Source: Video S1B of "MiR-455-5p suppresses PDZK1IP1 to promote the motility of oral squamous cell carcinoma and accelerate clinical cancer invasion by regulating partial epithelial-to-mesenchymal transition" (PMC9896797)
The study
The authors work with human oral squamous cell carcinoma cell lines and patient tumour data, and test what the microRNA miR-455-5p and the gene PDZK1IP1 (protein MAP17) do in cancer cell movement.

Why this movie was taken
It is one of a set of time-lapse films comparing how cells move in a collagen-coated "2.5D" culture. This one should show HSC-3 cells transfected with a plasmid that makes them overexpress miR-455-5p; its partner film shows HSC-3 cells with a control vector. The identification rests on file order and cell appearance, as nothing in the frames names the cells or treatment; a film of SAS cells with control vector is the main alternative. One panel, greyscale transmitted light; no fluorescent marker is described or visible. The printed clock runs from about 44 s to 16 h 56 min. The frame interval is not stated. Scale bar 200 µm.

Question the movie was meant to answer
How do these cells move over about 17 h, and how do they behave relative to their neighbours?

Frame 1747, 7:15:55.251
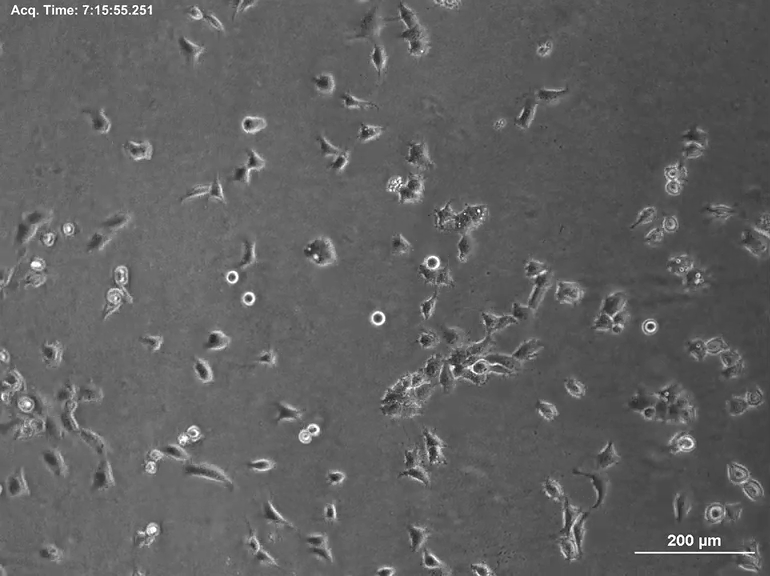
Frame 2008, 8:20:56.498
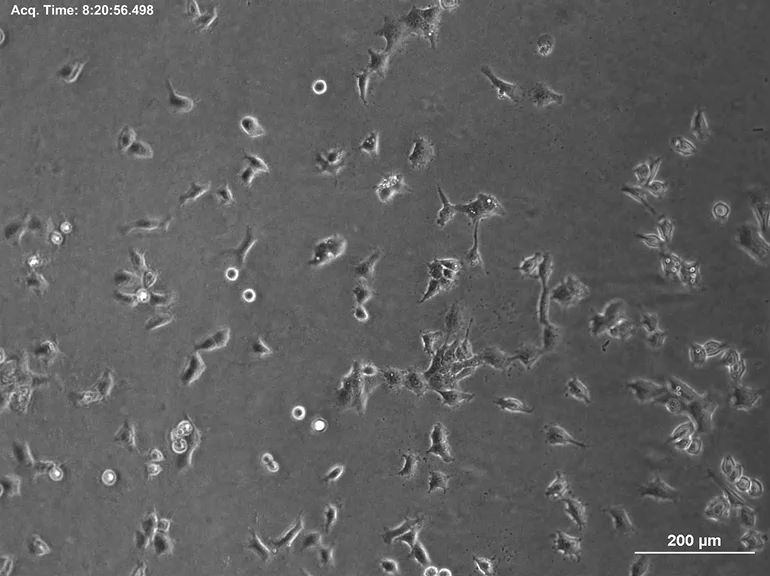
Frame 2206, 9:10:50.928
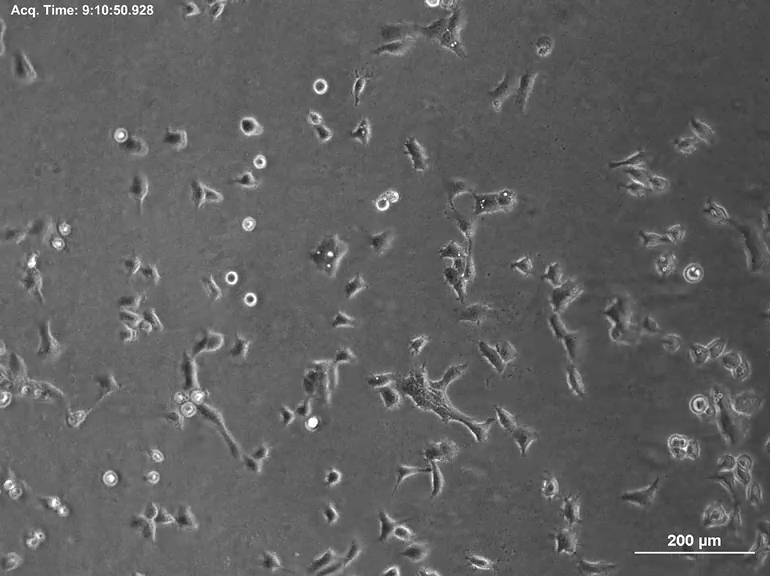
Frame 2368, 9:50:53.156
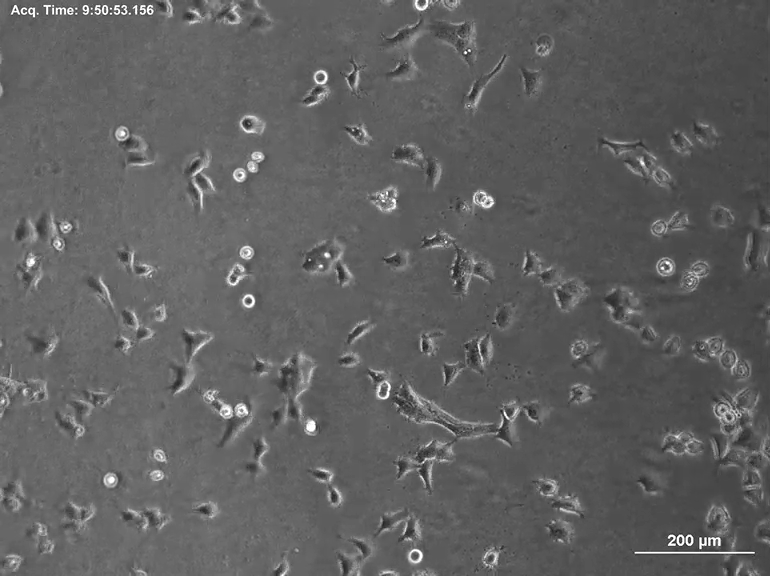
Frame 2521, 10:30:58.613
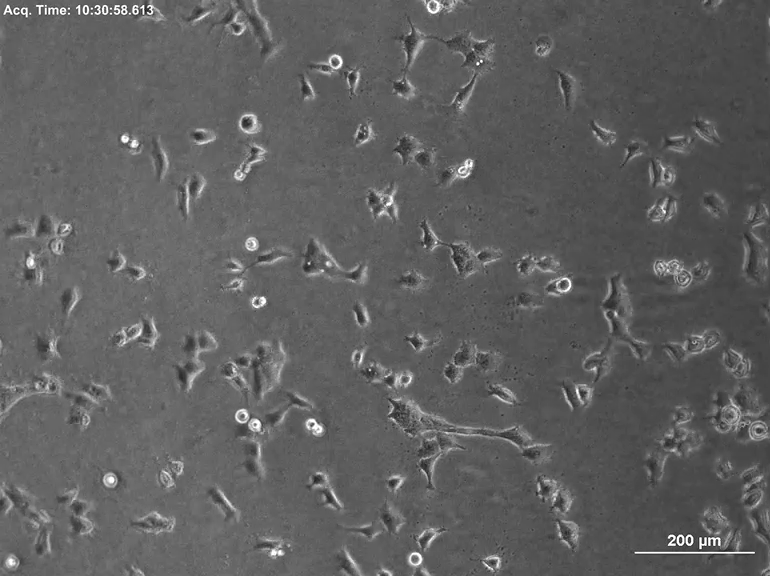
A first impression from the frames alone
A rounded, probably mitotic cell appears to be reeled back into its group along a retained tether. Frames: at 8:20 an elongated cell forms the left arm of a flat group. By 8:40 it is a bright ball joined to the group by a thin straight process. By 9:10 a bright ball sits directly against the group, and it becomes a doublet there by about 9:50. The other nearby ball at 8:40 is accounted for by a doublet below, so this is probably the same cell. By eye it shifts several tens of micrometres in 30 min, far above the typical hourly net displacement in the notes, and the gap closes more than the group itself moves. Established knowledge: rounded mitotic cells lose most focal adhesions and crawl little. Inference: the tether carried load and the group moved a dividing cell passively, so a mitotic cell would be cargo that is retrieved rather than lost. The notes report tethers surviving rounding but not transport along one.

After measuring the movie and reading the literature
Reeled-in dividing cell: different cells mistaken for one
The rounded cell said to be pulled back to its group between 8:20 and 9:50 is really different cells that barely moved; one other cell later in the film did move about 41 µm toward its group while rounding up to divide, for a reason not tested.

The claim was that a cell in the left arm of an inclusion-bearing group rounded by 8:40 while held by a thin thread, was drawn back by 9:10, and divided there by 9:50. Followed through every distinct 5-min image, this one event is not there (0 of 1).

At 8:40 the left arm of that group is two flat, dark cells, with no ball attached. The bright balls in that part of the field lie further left. One was a ring at 8:20 and has already divided; the other is a bright lobed body that stays in place until 9:50. At 9:10 the arm cell is still flat. It rounds at 9:15-9:20, already next to the group, and becomes a doublet just after 9:50. As a ball it shifts about 9 µm net and 12 µm at most, and its gap to the group stays at 17-21 µm. No tether is visible. The first reader joined different cells across widely spaced stills, which is the reader's own refuting condition. The inference that a tether carried load falls with it.

The measurement can see such motion when it exists. A ball tracker gave medians of 3-4 µm in about 30 min, with 9 of 55 tracks above 20 µm in this film and 8 of 70 in the control. Many of the fast ones are drifting or possibly dead cells, or balls beside a crawling neighbour; one in the control moves with a neighbour and then divides.

Two of the nine resemble the original description. In the clean one, at 15:46-16:30, an arm cell of another inclusion-bearing group rounds, moves 41 µm toward the group and divides there. A group inclusion shifts about 9 µm while its distance from the ball falls from 57 to 20 µm. The movement is seen; its cause is untested. Early speed followed by slowing suggests recoil of the cell's own process, but no process is resolved after rounding and the link was not cut. The second event moves 65 µm but has a moving neighbour beside it. How many dividing cells do not move inward was not counted.

Fig. 5 and the searched passages of the paper and supplement do not mention division or tethers. Nearest known are tethers that restrict departure from carcinoma clusters (PMC5862898) and retraction fibres that hold mitotic cells (PMC7423972). The finding as handed over is not real; the late event is a single lead, to be judged separately.

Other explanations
1. Named event: one ball reeled in along a load-bearing tether. Against: no ball on the group at 8:40 or 9:10; gap steady later. About 1%.
2. Named event: the group spreads over a stationary ball. The ball is nearly stationary, but the gap stays 17-21 µm. About 2%.
3. Event B: the group actively pulls the cell as cargo. For: motion toward the group; the inclusion moves about 9 µm, partly the same way. Against: it moves far less than the ball, and the ball decelerates. Not separable without cutting. About 20%.
4. Event B: carriage by an adjacent cell. Credible for event A and the control event, where a neighbour moves with the ball. No moving neighbour is seen between ball and group in B. About 15%.
5. Event B: free drift. True of the fastest track (frames 2143-2262, 64 µm), but B ends on the group and divides. About 5%.

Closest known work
Nearest opened: PMC5862898 (passages): 4T1 carcinoma cells in loose clusters joined by thin tethers that restrict departure; clusters form partly after division. Same: tether-limited departure. Differs: no rounded dividing cell drawn in, in the passages read.
PMC7423972 (opened, passages): review; cells rounding for mitosis disassemble focal adhesions and stay loosely attached by retraction fibres. Same: retained attachments. Differs: no displacement toward a group in the passages read.
PMC7614879 (abstract opening only): retraction fibres guide spindle position; Ras severs them. No transport claim there.
PMC7477119 (abstract opening only): breast cancer cells gain momentum by tethering to stem cells or osteoblasts; other partner cell, not mitosis.
Left as new: nothing from the named event. From event B, only one example of a 41 µm inward move while rounded, cause untested.

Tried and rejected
The first all-movie ball tracker returned nothing and was rerun faster. Fast tracks were not taken at face value: montages showed drifting cells, paired bright and possibly dead cells, and balls beside moving neighbours. Group centroid from a texture mask jumped as parts joined or left the mask, so the ball-to-group gap was used, and inclusion positions for event B; the nearer inclusion could not be matched in the last images, so the farther one was used. Results against a retrieval reading: most ball tracks barely move (medians 3-4 µm), the control has a similar fraction of fast balls (8 of 70 against 9 of 55), and the named ball did not approach its group. The search on HSC-3 division in clusters found nothing relevant.

